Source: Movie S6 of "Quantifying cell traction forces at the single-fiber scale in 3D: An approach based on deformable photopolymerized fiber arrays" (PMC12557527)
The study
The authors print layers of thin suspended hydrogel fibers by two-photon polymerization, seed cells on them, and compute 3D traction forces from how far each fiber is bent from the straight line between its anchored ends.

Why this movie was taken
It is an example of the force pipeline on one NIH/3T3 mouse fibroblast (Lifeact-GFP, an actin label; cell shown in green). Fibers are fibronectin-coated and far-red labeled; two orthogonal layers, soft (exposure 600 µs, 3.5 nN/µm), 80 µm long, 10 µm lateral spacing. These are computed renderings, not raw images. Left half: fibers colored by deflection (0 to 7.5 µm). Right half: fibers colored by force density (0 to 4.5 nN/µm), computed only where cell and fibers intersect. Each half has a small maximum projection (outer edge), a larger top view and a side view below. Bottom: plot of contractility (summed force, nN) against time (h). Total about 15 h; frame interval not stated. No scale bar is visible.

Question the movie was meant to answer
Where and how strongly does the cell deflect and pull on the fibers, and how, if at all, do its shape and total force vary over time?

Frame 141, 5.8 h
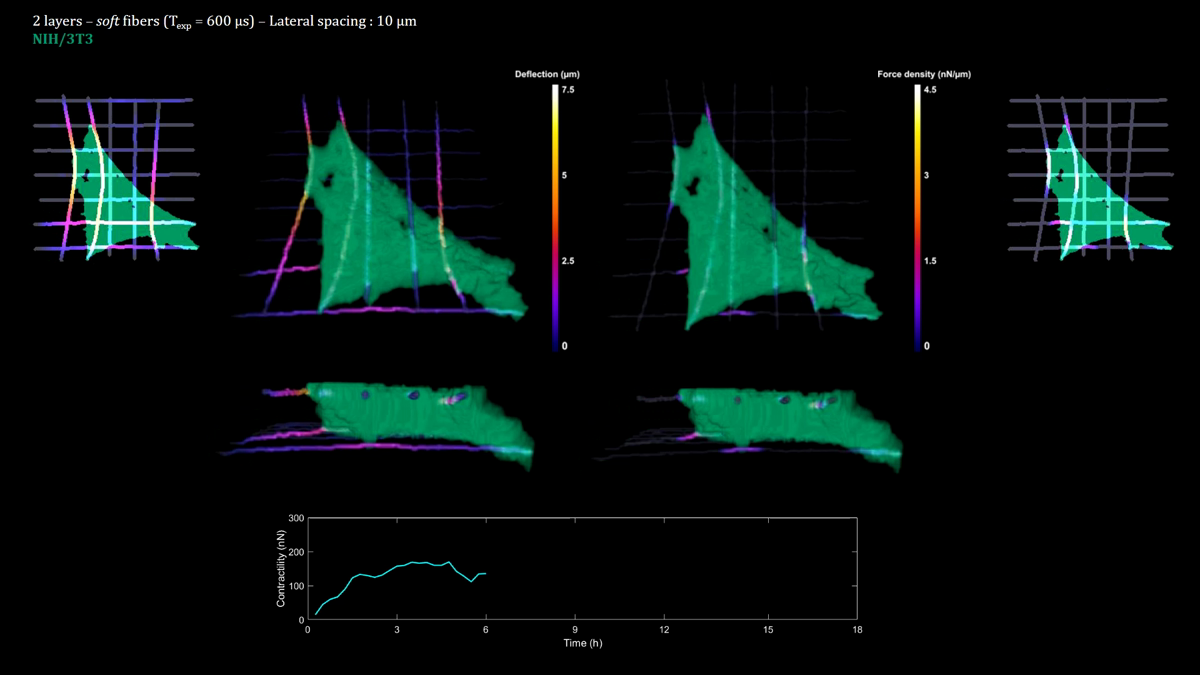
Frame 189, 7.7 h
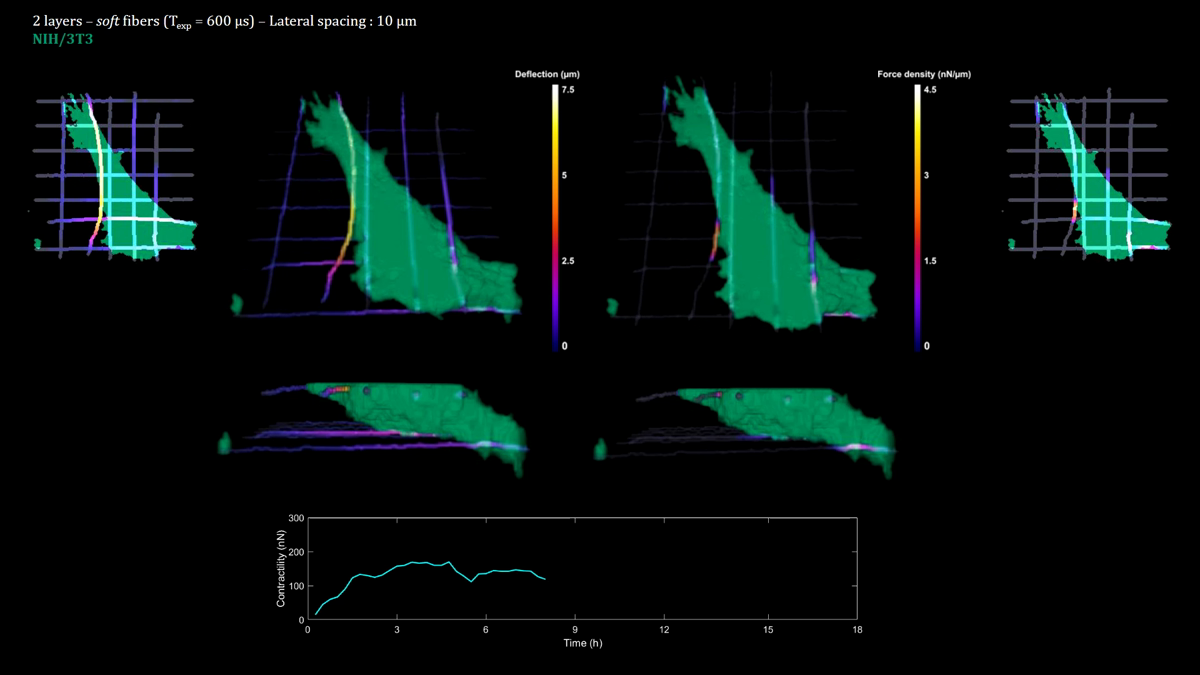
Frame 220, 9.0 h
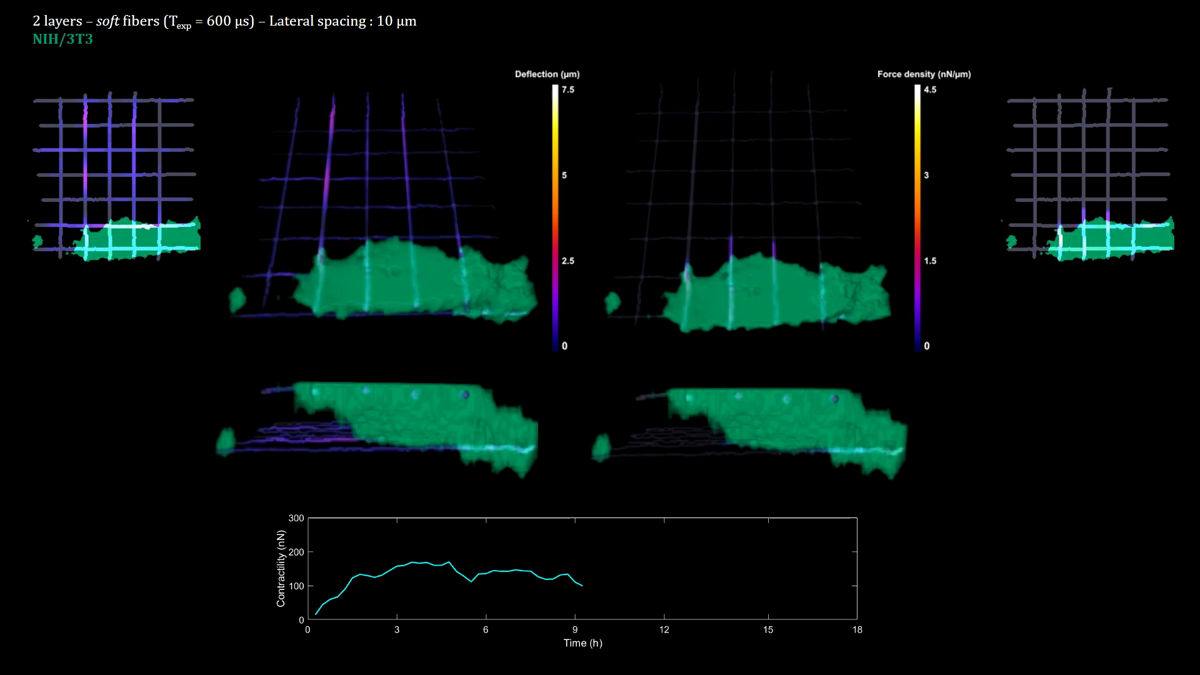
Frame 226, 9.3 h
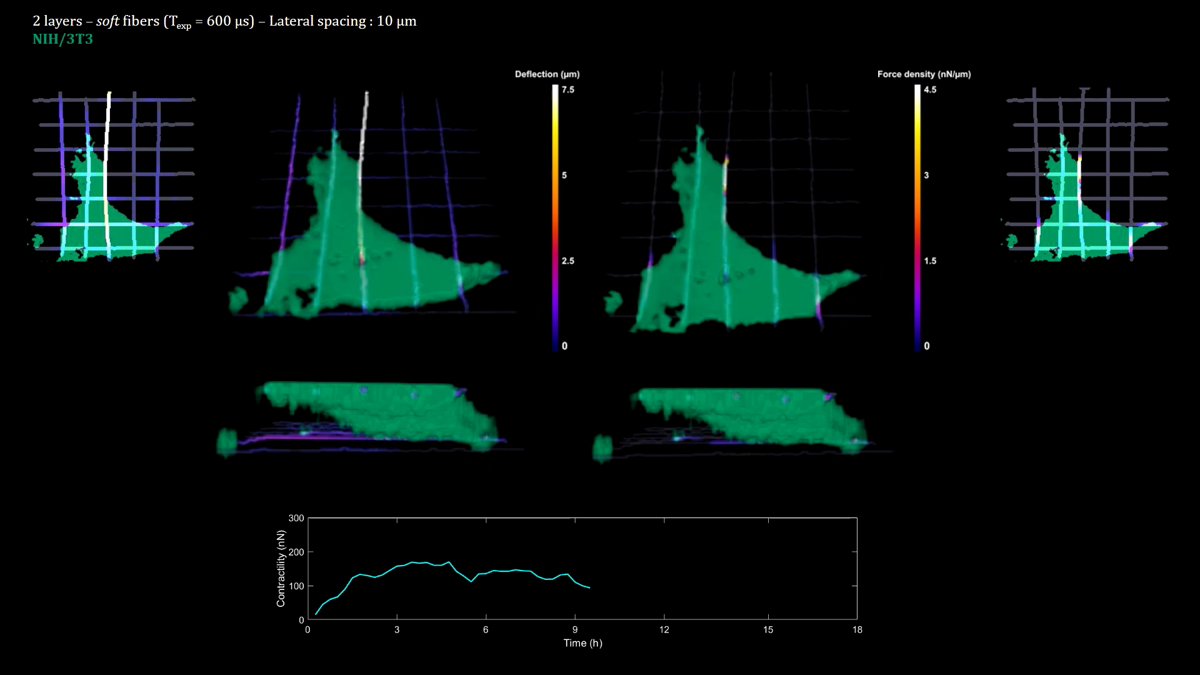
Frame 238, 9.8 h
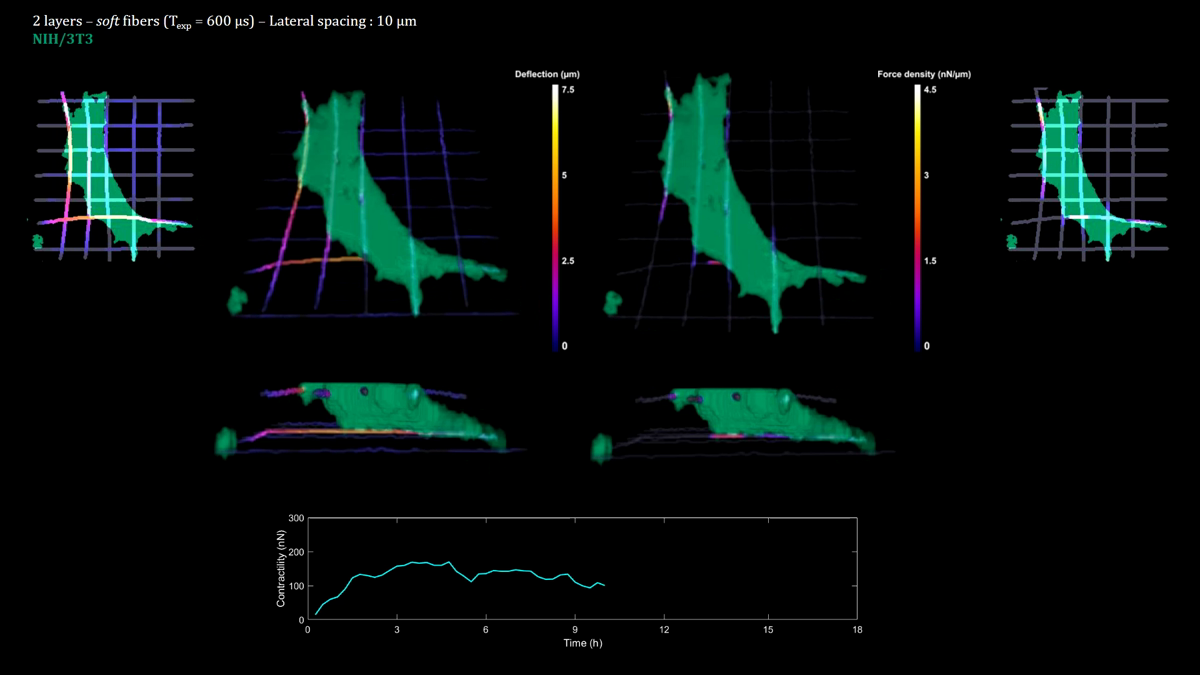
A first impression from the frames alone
The tail's lengthwise pull may be largely invisible to the method, leaving the measured forces unbalanced. Seen: while the cell is stretched along the upper fibers (6.4-7.3, 8.1-9.0, 9.8-11.1 h), the second-to-last lower fiber arches along the upper fibers toward the tail, as well as toward the upper layer. I see no other lower fiber bent equally in the opposite direction. When the tail collapses at 9.0 h, the arch disappears in the same step. Established: a thin fiber reports sideways pull by bending, but barely moves when pulled along its own length. Inference: the missing counterforce is the tail tip pulling lengthwise on the upper fibers it follows. Contractility would then depend on cell orientation, and part of the weak coupling between shape and force could be a measurement bias: an elongated cell would be under-read.

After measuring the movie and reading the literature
Lengthwise pulls on fibers escape the force map
When this one fibroblast stretches along the upper fibers, a lower fiber bows toward its tail with no equal opposite bend, most likely because the method cannot see pulls along a fiber, a limit the authors already report and measure in another cell.

Three limits come first. The decisive test, summing this cell's force vectors, cannot be done from the renders. The one lengthwise readout available does not track the arch. And measured contractility is not lower when the cell is elongated.

A cell's pulls must sum to zero, yet in this one fibroblast the visible ones do not appear to. In both elongated phases the second-to-last lower fiber bows toward the tail, 2.9 um on average, while no lower fiber bows the other way by more than 0.41 um (noise 0.14 um). When the same cell lies across the scaffold, lower fibers on its two sides bow inward in roughly balanced fashion, so the measurement can see a counterforce when it is transverse. Summed bow follows the cell's reach (Spearman 0.81). The arch goes with the tail between 8.75 and 9.0 h, also in the raw Movie S1. Of three other cells, one shows a similar event: in the HUVEC of S9 a lower fiber bows 3.2-3.5 um for two time points, but a neighbor bends back by about 1 um. The two fibroblasts on stiffer fibers show no clear case.

The likeliest partner is a pull along the upper fibers, which the model omits. Lengthwise pulls do seem to exist: a speckle on one upper fiber slides opposite to the arch, by about 20 px at 4 h, and returns close to rest at 9.0 and 11.5 h. But across 53 time points it does not correlate with the arch (0.14), and it sits at rest at 10-10.5 h while the arch is large. It is one speckle on one fiber, and one control fiber shows an unexplained shift of up to 5 px. So it does not show that this fiber balances the arch. Whether the tail tip pulls, on which fiber, or on the wall, is untested.

The bias claim has no support here: 127 nN elongated, 116 nN compact. This does not exclude under-reading.

The main claim is in the source paper. It states that ignoring axial force underestimates contractility, warns about large cells aligned with fibers, and estimates axial stiffness. Supplementary Note 3 runs the proposed vector sum on a HUVEC: the residual reaches 65% of contractility when both layers are held, near zero on one layer. Fig. 1C shows this very cell, without force analysis.

Verdict: correct observation in one cell, a probable and published explanation, and no support for the orientation bias. The texture readout needs raw stacks and many speckles.

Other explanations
1. Tail tip or lower edge holds the scaffold wall, not fibers: about 15%, may coexist. For: cell reaches the field edge; the speckle is at rest at 10-10.5 h under a full arch. Against: walls are anti-adhesive resin. Not testable here.
2. Counterforce shared over lower fibers in bends too small to see: about 5%. Against: fibers 1-4 SD 0.14 um, minimum -0.41 um.
3. Segmentation artefact: below 3%; arch and its loss are in raw S1.
4. Purely vertical arch or perspective: below 3%; measured in the flat inset beside straight neighbors.
For the speckle alone: geometry of a bowed fiber gives about 2 px or less by my estimate, against up to 22 px; coating transport is unlikely as it returns; mistracking is possible, since the template also fits control fibers 3 and 4 (median r 0.95 and 0.88).

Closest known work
PMC12557527 (source, opened): same assay, imbalance and cause, quantified for one HUVEC. Left as new: only this cell's one-sided bow as a further example, plus an untested texture readout on one fiber. PMC7374753 (opened in passages): fibroblasts on suspended fibers; force vectors are assigned along stress fibers and fitted to beam displacement; no residual test in the passages read. PMC5325618 (abstract only): general underestimation in traction microscopy. PMC12704804, the correction to the source paper, could not be opened.

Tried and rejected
Speckle as a gauge of the missing counterforce: rejected, no correlation with summed bow (0.14), fiber 6 (0.08) or reach (0.07); with reach it is +0.46 up to 5.5 h and -0.46 after. Contractility vs reach after 1.5 h: -0.31, autocorrelated; phase means 127 vs 116 nN go the other way. Texture controls: fibers 3 and 4 read within 1 px to 5.5 h; later fiber 4 reads 0 to -3, and fibers 3 and 4 jump (28, 11; 26, 13 px) at poor fits (r 0.25-0.63). Fiber 5 reads -2 to -5 px from 4 h on, and does not return at 9.0 or 11.5 h, so a spurious shift of that size is possible. A second window on fiber 2 agreed to 3.5 h (+17 vs +13) but failed often later; fiber 1 gave no stable match. Speckle tracking fails at 4.75-5.25, 8.25-8.75 and 14.5 h, so the collapse itself is not followed. Force sum in nN not attempted. Five searches gave no other paper on this blind spot.

